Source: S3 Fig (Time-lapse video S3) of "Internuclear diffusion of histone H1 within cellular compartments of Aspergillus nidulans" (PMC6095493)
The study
The authors ask whether the linker histone H1 stays with its own nucleus or moves between nuclei that share a hyphal compartment. They use photoactivated H1 in single strains, and heterokaryons, in which genetically distinct nuclei share one cytoplasm after hyphae fuse (anastomosis).

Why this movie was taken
It is one of three heterokaryon time-lapses. Two living strains with complementary auxotrophic markers were grown together: LO1699, with native histone H1 fused to GFP (green nuclei), and HA344, with native histone H1 fused to RFP (red nuclei). Single panel: green and red merged, apparently over a transmitted-light image of the hyphae. The Methods describe deconvolved maximum projections, 100X oil objective, 30°C. Timing is unsure: the matching figure says continuous imaging for about 95 min (95 frames; this file has 92), whereas the Methods give 15 min intervals. No clock or scale bar is visible in the frames supplied.

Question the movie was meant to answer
When hyphae of the two strains fuse, where are the green and red nuclei over time, and does the colour of individual nuclei change or stay the same?

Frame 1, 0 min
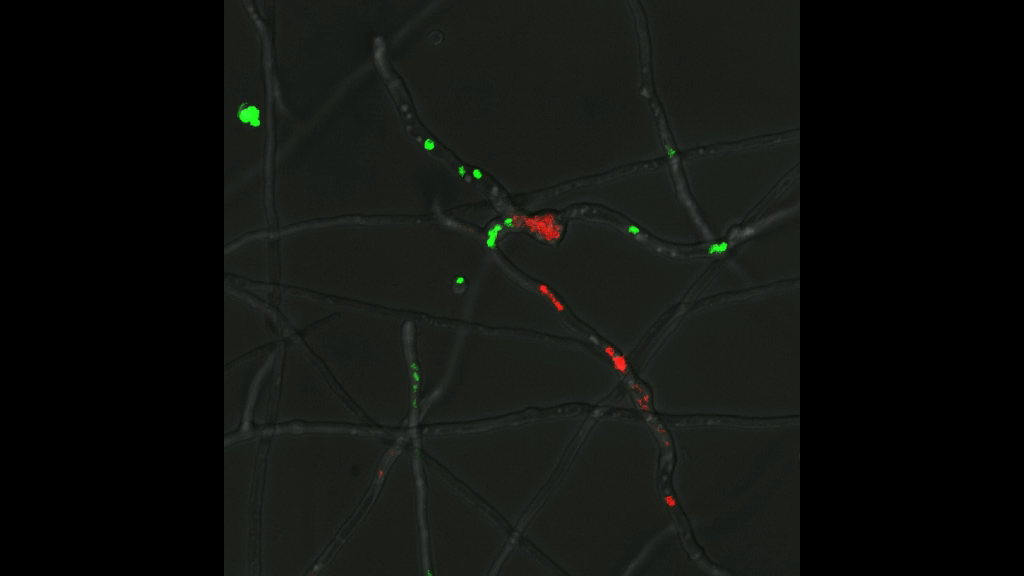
The system is a heterokaryon, in which hyphae of two *Aspergillus nidulans* strains fuse and pool their cytoplasm so that complementary auxotrophies can be covered. The hyphae are tubes divided by septa into compartments holding several nuclei, which are normally spaced and moved along microtubules. Linker histone H1 binds DNA at the nucleosome and is made on ribosomes in the cytoplasm, so in a shared compartment newly made H1 could enter any nucleus. H1 already on chromatin might also dissociate and be exchanged. The movie asks whether nuclei keep their parental tag or acquire the other one.

Both nuclear types are already close together. Compact H1-GFP nuclei lie along the upper hypha, and others are crowded into a bend directly beside a swollen cell filled with grainy H1-RFP. Beyond the bend, the same hyphal path carries H1-RFP nuclei, some drawn out along its axis, as if being moved or squeezed. This arrangement suggests fusion, but overlapping hyphae in a projection could look similar. The swollen cell may be an old conidium or a fusion site. Its signal is far larger than one nucleus, so it could be clustered nuclei, H1-RFP off chromatin, or material in a vacuole. No nucleus clearly carries both tags yet.

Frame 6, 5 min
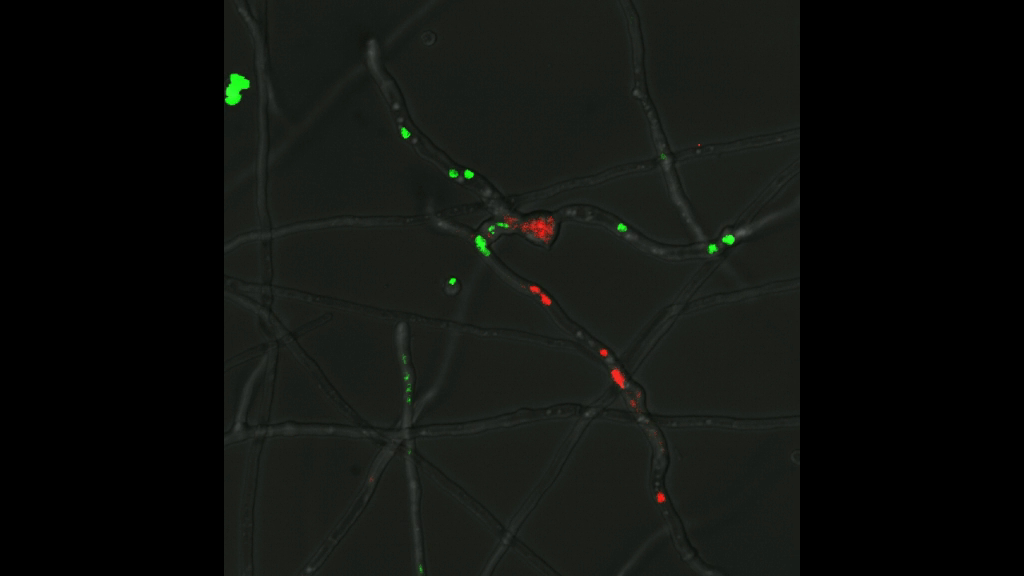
The nuclei are being repositioned separately within shared hyphae, and each keeps its parental H1 tag. In the upper hypha, the leading H1-GFP nucleus travels toward the tip while the pair behind it stays put, so bulk cytoplasmic flow alone is an unlikely cause. In *A. nidulans*, dynein and microtubules drive such nuclear migration, and probably do so here.

Beyond the swollen cell, two touching H1-GFP nuclei separate. On the H1-RFP side, a large nucleus slides away from its smaller neighbour, mostly by the last minute. Either pair could be sisters after mitosis, but no division was seen, so simple migration fits as well.

At the bend, some H1-GFP chromatin draws into a thin strand toward the swollen cell, while the compact mass shifts slightly toward the H1-RFP hypha. This suggests pulling or squeezing through a narrow passage, without yet proving cytoplasmic continuity. With no clear double-tagged nucleus, the movie shows no H1 exchange so far, although bright signal could mask a weak second tag.

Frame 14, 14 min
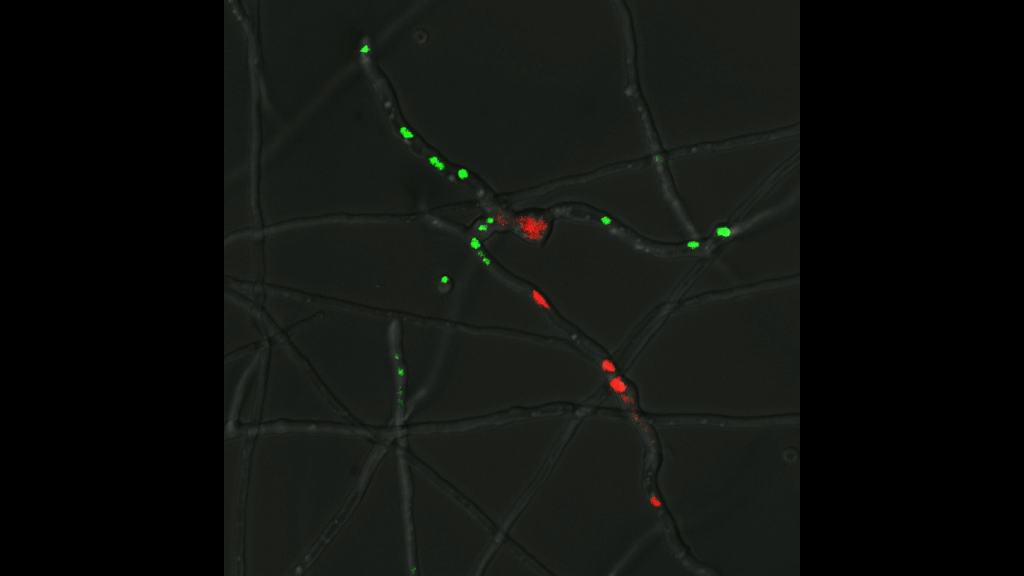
Nuclei keep being shuttled individually and in both directions, and each still carries only its parental H1 tag. In the upper hypha, the leading H1-GFP nucleus advances until about 9 min, then backs away from the tip while one nucleus behind it moves forward. Opposite movements in one tube argue further against bulk flow and suggest competing pulls, probably dynein and other microtubule forces. A small H1-GFP body appears at the tip around 11 min and is still there at 14 min. A fine line, possibly a septum, crosses the hypha between it and the other nuclei, so it probably came into focus rather than migrated past them.

At the bend, the thin H1-GFP strand gathers into compact bodies, so that stretching was reversible. A grainy H1-GFP tail now extends from the mass toward the H1-RFP nuclei, supporting nuclear deformation in a narrow passage. Farther along, the smaller H1-RFP nucleus rejoins its larger neighbour late in the interval, so their earlier separation need not reflect mitosis. The H1-RFP dumbbell nearest the bend, two lobes joined by a thin thread, draws into one body by about 7 min and stays one, with its total signal roughly unchanged. This looks more like one stretched nucleus recoiling than a division, although two touching nuclei can't be excluded.

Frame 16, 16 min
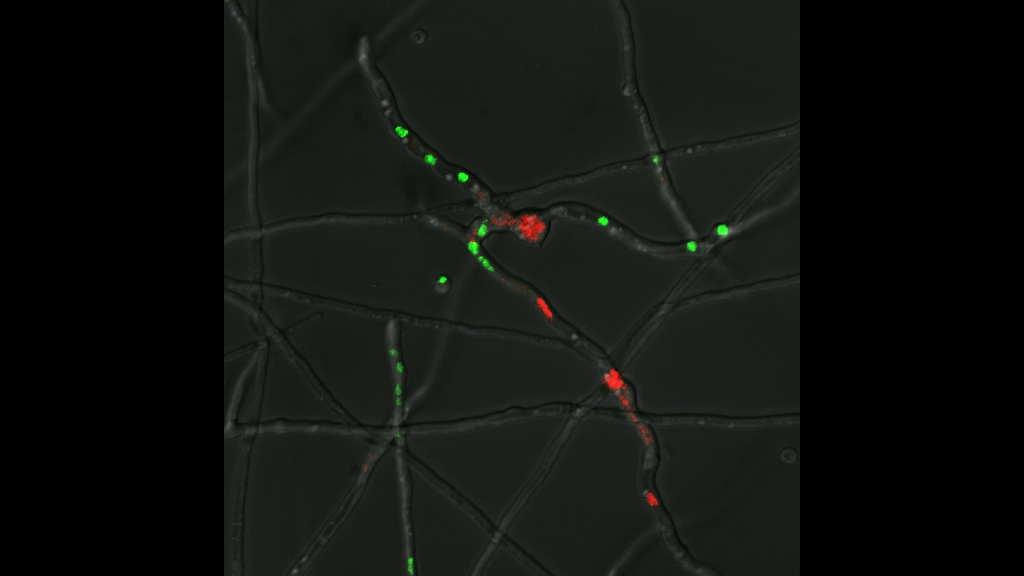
The nuclei at the junction are still being pulled and compacted individually, and none visibly swaps its H1 tag. In the upper limb of the bend, the H1-GFP fragments draw together into one body, which suggests they were parts of a single deformed nucleus or closely grouped nuclei. The H1-RFP nucleus nearest the bend stretches at 15 min, then shortens slightly farther away, while the next two close up into one mass, probably touching or overlapping.

Faint, grainy H1-RFP-channel signal now lies beside the H1-GFP nuclei, in the neck of the upper hypha and in the tube leading to the H1-RFP nuclei. It could be cytoplasmic H1-RFP or autofluorescent organelles. Weak signals rise together in separate hyphae too, so a focus or display change is likely, and this is not evidence of H1 transfer.

The H1-GFP body at the tip fades and is gone by 16 min; with the focus also changing, it more likely left focus than moved away.

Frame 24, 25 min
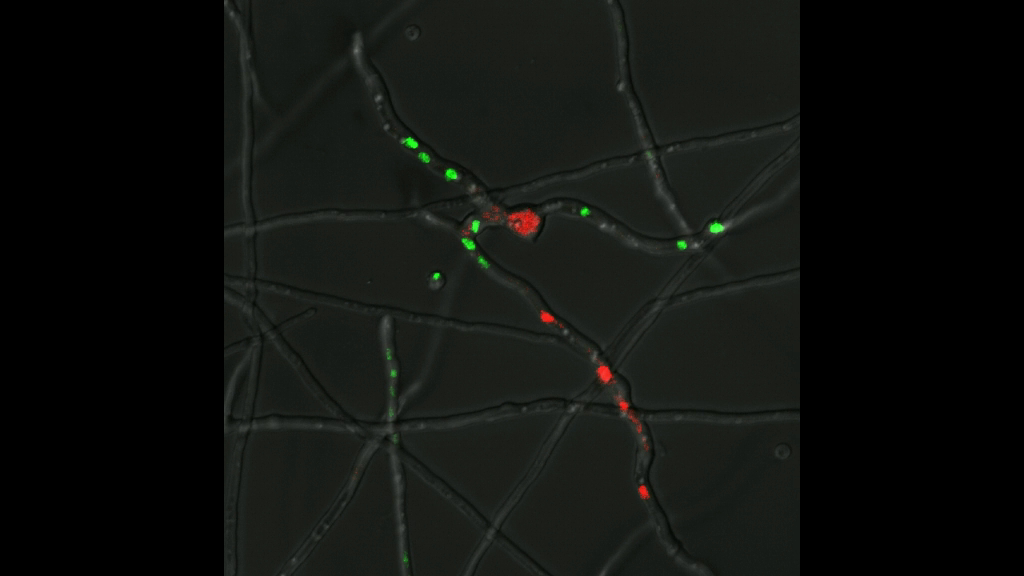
Nuclei in this system come into contact and part again without fusing or visibly exchanging H1. In the upper hypha, the rear H1-GFP nucleus first moves tipward and closes on the middle one by 17 min. The middle nucleus then leaves it and joins the leading nucleus, the two appear as one mass at 20 to 21 min, and they are distinct again by 22 to 23 min. The H1-GFP bodies at the bend likewise merge into a near-continuous strip and separate. The H1-RFP mass that closed up at 16 min splits into two by 19 to 20 min, which supports touching rather than fusion.

Movement comes in bursts. In the hypha beyond the swollen cell, one H1-GFP nucleus stretches at 17 min, its thin end toward that cell, and by 19 min is compact and closer to it, then nearly stops. A narrow leading end suggests pulling at one point, probably by dynein on microtubules. The H1-RFP nucleus nearest the bend instead moves away from it and rounds up by 25 min. Any weak tag exchange would still be hidden by the bright signals.

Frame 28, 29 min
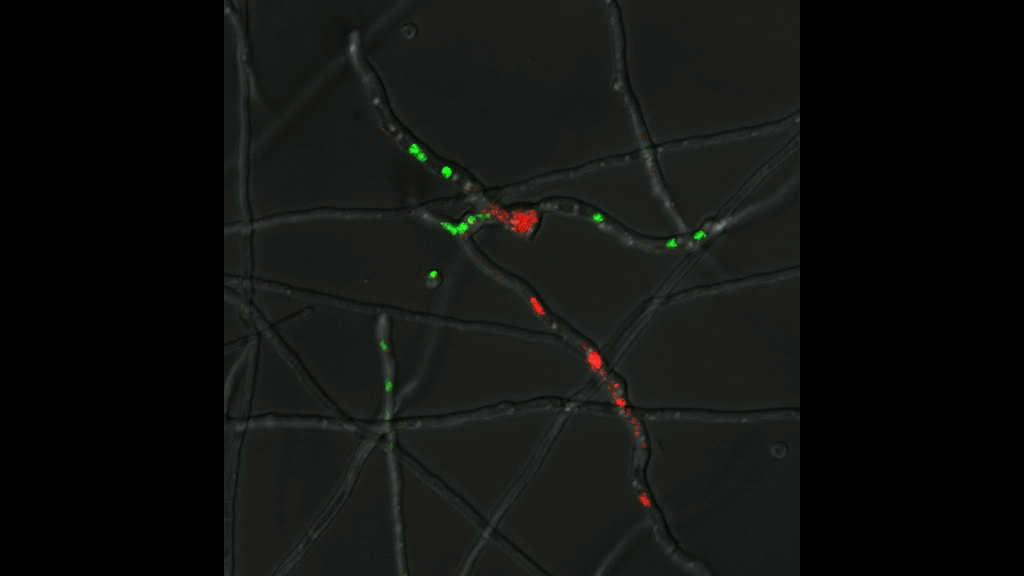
The H1-GFP nuclei at the junction reverse direction, leaving the tube that leads to the H1-RFP nuclei. The H1-GFP nucleus in that tube backs up between 25 and 27 min and joins its neighbour at the bend by 28 min. By 29 min this chromatin forms an irregular strip across the bend, with a thin, beaded end reaching the grainy H1-RFP beside the swollen cell. Its passage from tube to bend suggests an open lumen there, without proving continuity with the H1-RFP nuclei. The thin leading end again fits pulling at a point, probably by dynein, or squeezing through the neck.

The two H1-RFP nuclei nearest the bend move toward it, the first elongating, while the farthest moves away, so one steady flow cannot explain all of this. Beyond the swollen cell, the near H1-GFP nucleus jumps away from it around 27 min while the far pair moves toward it.

Even where the strip meets the H1-RFP grains, no nucleus visibly changes its tag. Overlap in projection is not H1 exchange.

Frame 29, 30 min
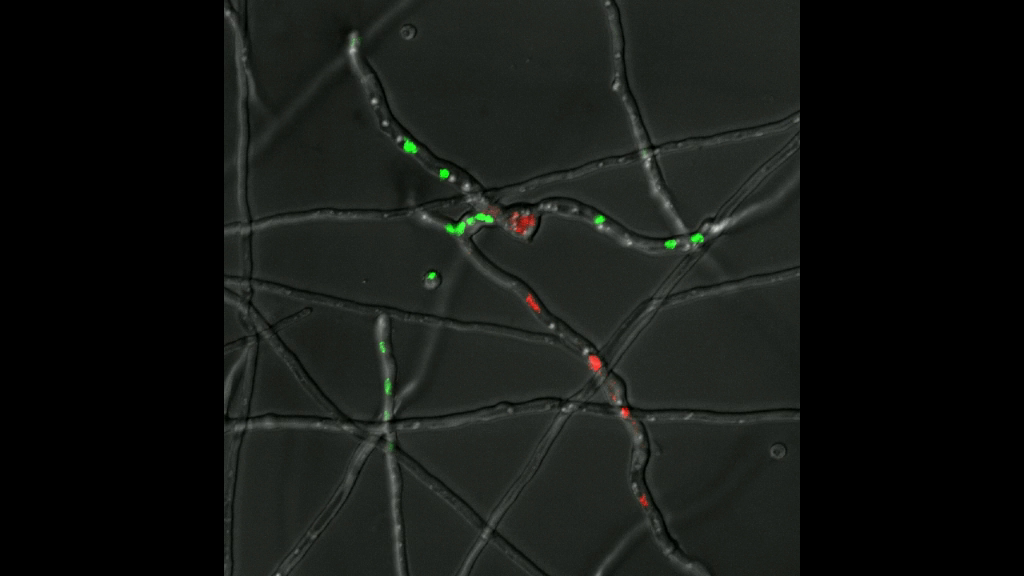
The H1-GFP chromatin at the junction shifts its mass toward the swollen cell. The thin, beaded end seen at 29 min is now a thick, lobed body in the neck, while the rear part stays at the bend. A narrow end that leads and then fills fits a nucleus pulled from one point, probably by dynein, or squeezed through a constriction. Closely packed nuclei could look the same.

The H1-RFP nucleus nearest the bend creeps toward it, still elongated, and the two leading H1-GFP bodies in the upper hypha close into one mass, probably by contact.

The grainy H1-RFP thins in the swollen cell, the neck and between distant nuclei all at once, as the hyphae look sharper. A focus or display change is therefore likelier than H1-RFP loss or uptake by the adjacent H1-GFP nuclei, which show no second tag. Faint H1-GFP signal returns at the tip, so the earlier body there may only have left focus.

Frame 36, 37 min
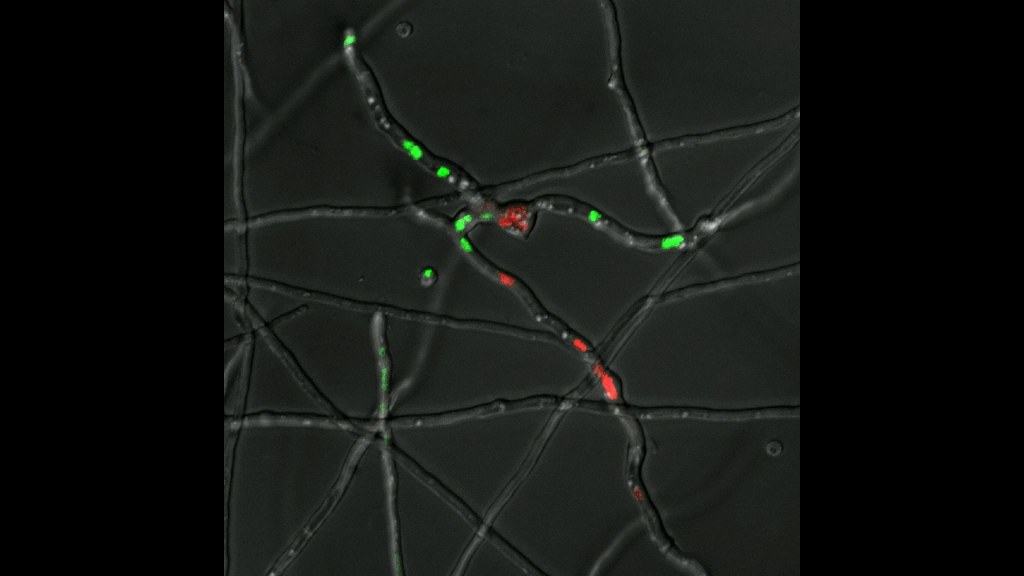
H1-GFP and H1-RFP nuclei now approach each other along the tube below the junction, each keeping its own tag. The H1-GFP chromatin swings back from the neck: its main mass enters the tube by 32 min, and by 34 min a separate body sits in the tube while another remains at the bend. Only faint remnants stay in the neck, so the strip probably held at least two nuclei. Meanwhile the nearest H1-RFP nucleus creeps steadily toward the bend and roughly halves the gap, with the next two following. Opposite movements in one tube argue against bulk flow and fit separate motor-driven pulls, if the lumen is continuous.

At 31 min H1-GFP beads overlap H1-RFP grains in the neck, but the mixed signal is gone a minute later, so projection overlap is likelier than H1 exchange.

The far H1-GFP pair beyond the swollen cell closes into one mass by 37 min, probably touching. The H1-GFP body at the tip of the upper hypha is bright again from 31 min, supporting a focus change earlier.

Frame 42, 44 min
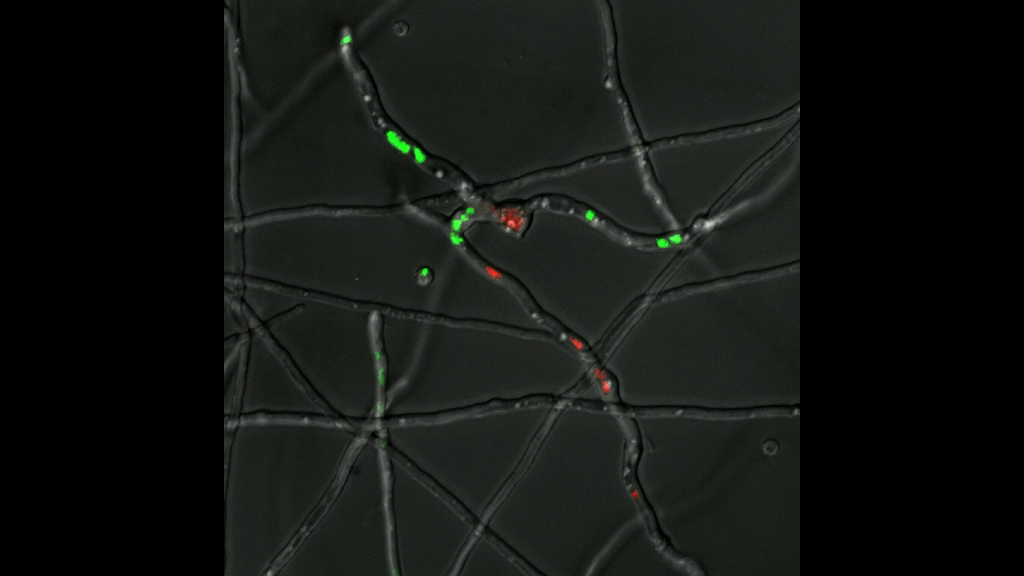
The junction's H1-GFP nuclei make another brief excursion toward the swollen cell and return without visibly picking up H1-RFP. At 39 min only, a thick H1-GFP body fills the neck and touches the grainy H1-RFP. The body at the bend shrinks then, but the neck gains far more signal than the bend loses, so a nucleus moving during the exposure or rising into focus may be exaggerated here. By 41 min it has pulled back, and by 44 min the nucleus in the tube has rejoined the bend in a lobed chain. The nearest H1-RFP nucleus keeps creeping after it, so the approach from both sides seen earlier has become a pursuit. The next H1-RFP nucleus slides away until about 42 min, then returns, which again fits individual pulling.

In the upper hypha the rear H1-GFP nucleus drifts tipward, then moves abruptly with its leading neighbour in the last minute. Beyond the swollen cell, the H1-GFP mass resolves into two again, supporting contact rather than fusion.

The third H1-RFP nucleus is a compact body farther from the bend by 38 min. Its long, bright form at 37 min lasted one frame, spanning the old and new positions, so it probably moved quickly rather than lost H1.

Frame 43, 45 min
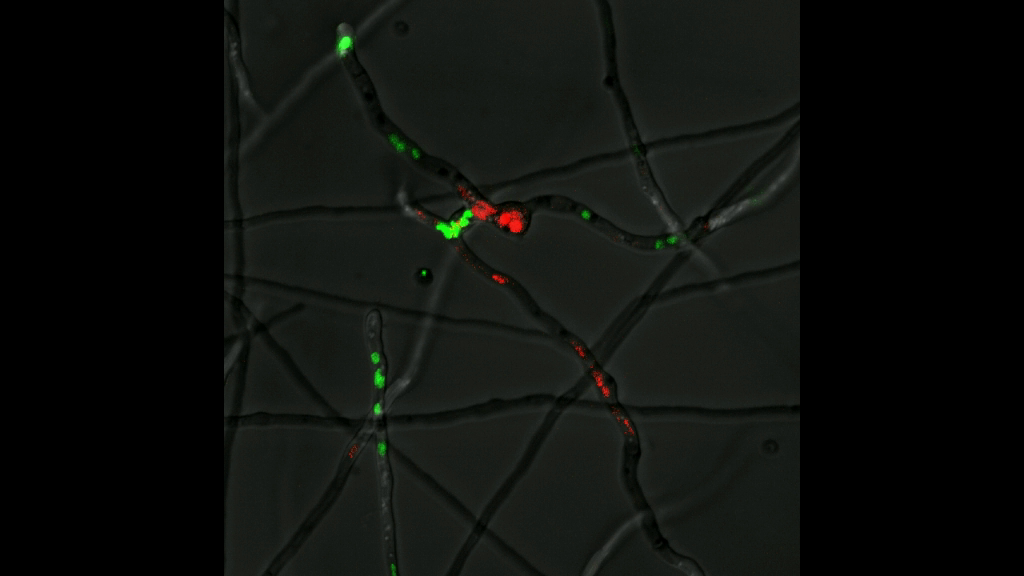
Most of what changes in this minute is which nuclei are in focus. The hyphal organelles flip from bright to dark, while H1-GFP nuclei brighten in the separate lower hypha and dim in the upper one. These changes therefore don't report H1 gain or loss.

The new focal depth shows that the swollen cell holds two compact, round H1-RFP bodies within grainy signal, with another H1-RFP mass in the neck. This favours clustered nuclei over purely vacuolar material, although swollen vacuoles could also look round. Neck and bend thus hold both parental tags side by side.

The H1-GFP chromatin at the bend now bulges toward the short side branch instead of down the tube, so it may have shifted, or a deeper part came into view. The nearest H1-RFP nucleus slips slightly away, interrupting its pursuit.

Mixed speckles within the H1-GFP strip probably reflect H1-RFP above or below it. Uptake can't be excluded there, but the separate nuclei keep a single visible tag.

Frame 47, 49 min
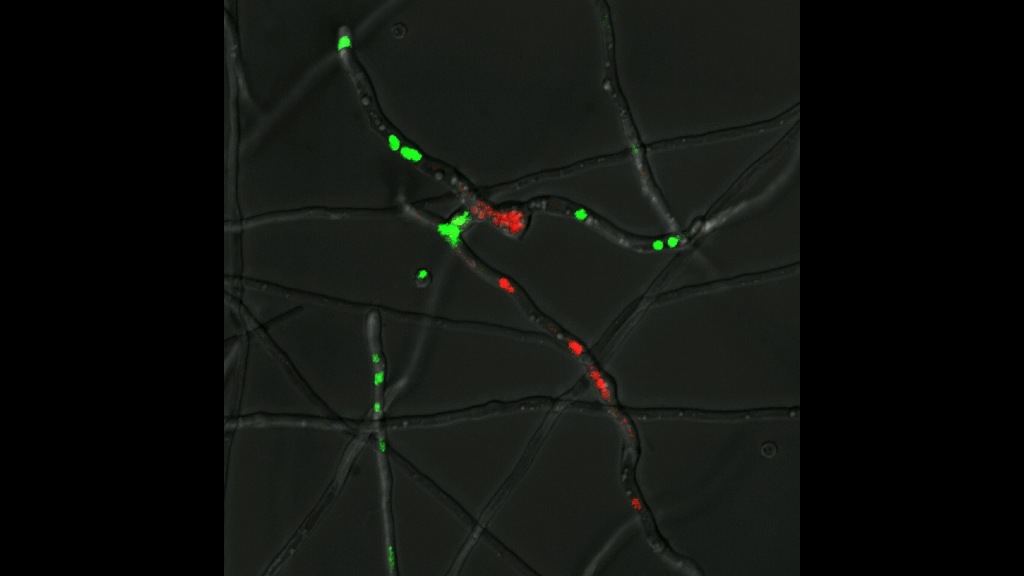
The nuclei still hold their parental H1 tags after the refocus at 49 min, and the doubtful mixed signal at the junction has nearly gone. From 45 to 48 min even the fine grain is unchanged, so this is one repeated image and says nothing about whether the nuclei paused.

The speckles within the H1-GFP strip fade at the new depth, supporting H1-RFP lying above or below it rather than uptake. The lobe toward the side branch keeps its place in this sharper view, so that chromatin probably did shift toward the branch after 44 min; a further lobe now points down the tube. The junction's H1-GFP chromatin is thus drawn three ways, toward neck, branch and tube, as expected of several nuclei pulled separately. The nearest H1-RFP nucleus sits slightly farther from the bend, so its pursuit has stalled or reversed.

H1-GFP nuclei in the upper hypha and beyond the swollen cell are bright and compact again, so their dimming was not H1 loss. The swollen cell's round H1-RFP bodies blur into grains, leaving their nuclear identity open. The small H1-RFP body far down the tube is visible again, close to where it lay at 44 min, so it had only left focus.

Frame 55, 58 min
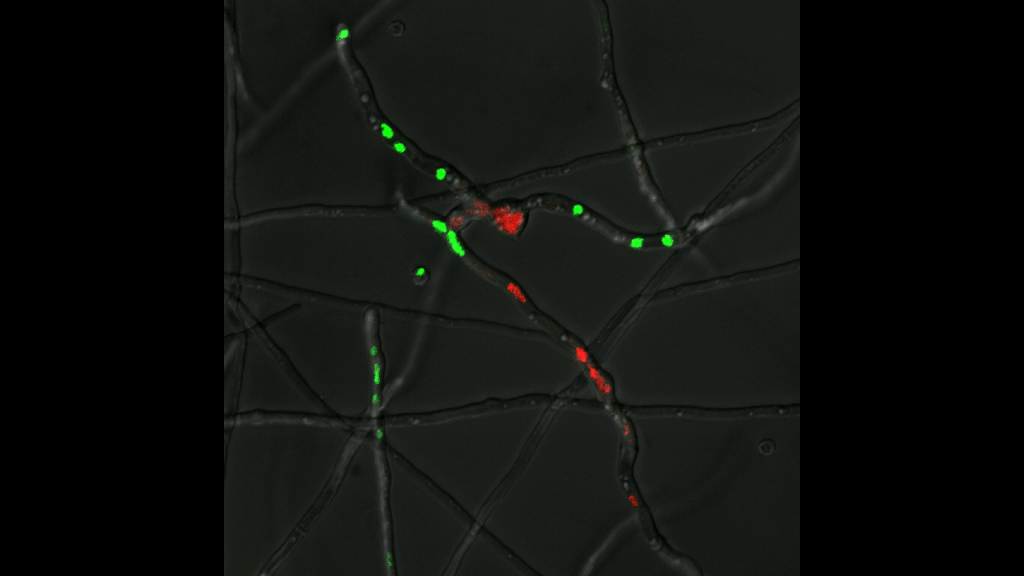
The H1-GFP chromatin at the junction pulls out of the neck and resolves into two nuclei or nuclear groups, neither visibly carrying H1-RFP. It rounds up at the bend by 50 min, then extends toward both the side branch and the tube. By 58 min it has become a compact body on the branch side and an elongated one in the tube. The lobed mass was therefore probably nuclei in contact, and no division was visible. A slight mixed rim at 50 min is gone by 52 min, fitting overlap. As the H1-GFP withdraws, grainy H1-RFP brightens at the bend end of the neck, about two- to threefold by 58 min, while the swollen cell's signal stays level. H1-RFP-bearing material has therefore probably moved in behind the H1-GFP nuclei, though a local focus shift is possible.

The nearest H1-RFP nucleus moves farther from the bend, confirming that its approach reversed.

In the upper hypha, the rear H1-GFP nucleus leaves its neighbours and travels toward the swollen cell between 50 and 53 min, then parks, while the other two edge tipward. In the hypha beyond, one H1-GFP nucleus leaves its partner after 54 min, stretching before it compacts. These bursts in opposite directions again favour individual motor-driven pulling, probably by dynein, over flow.

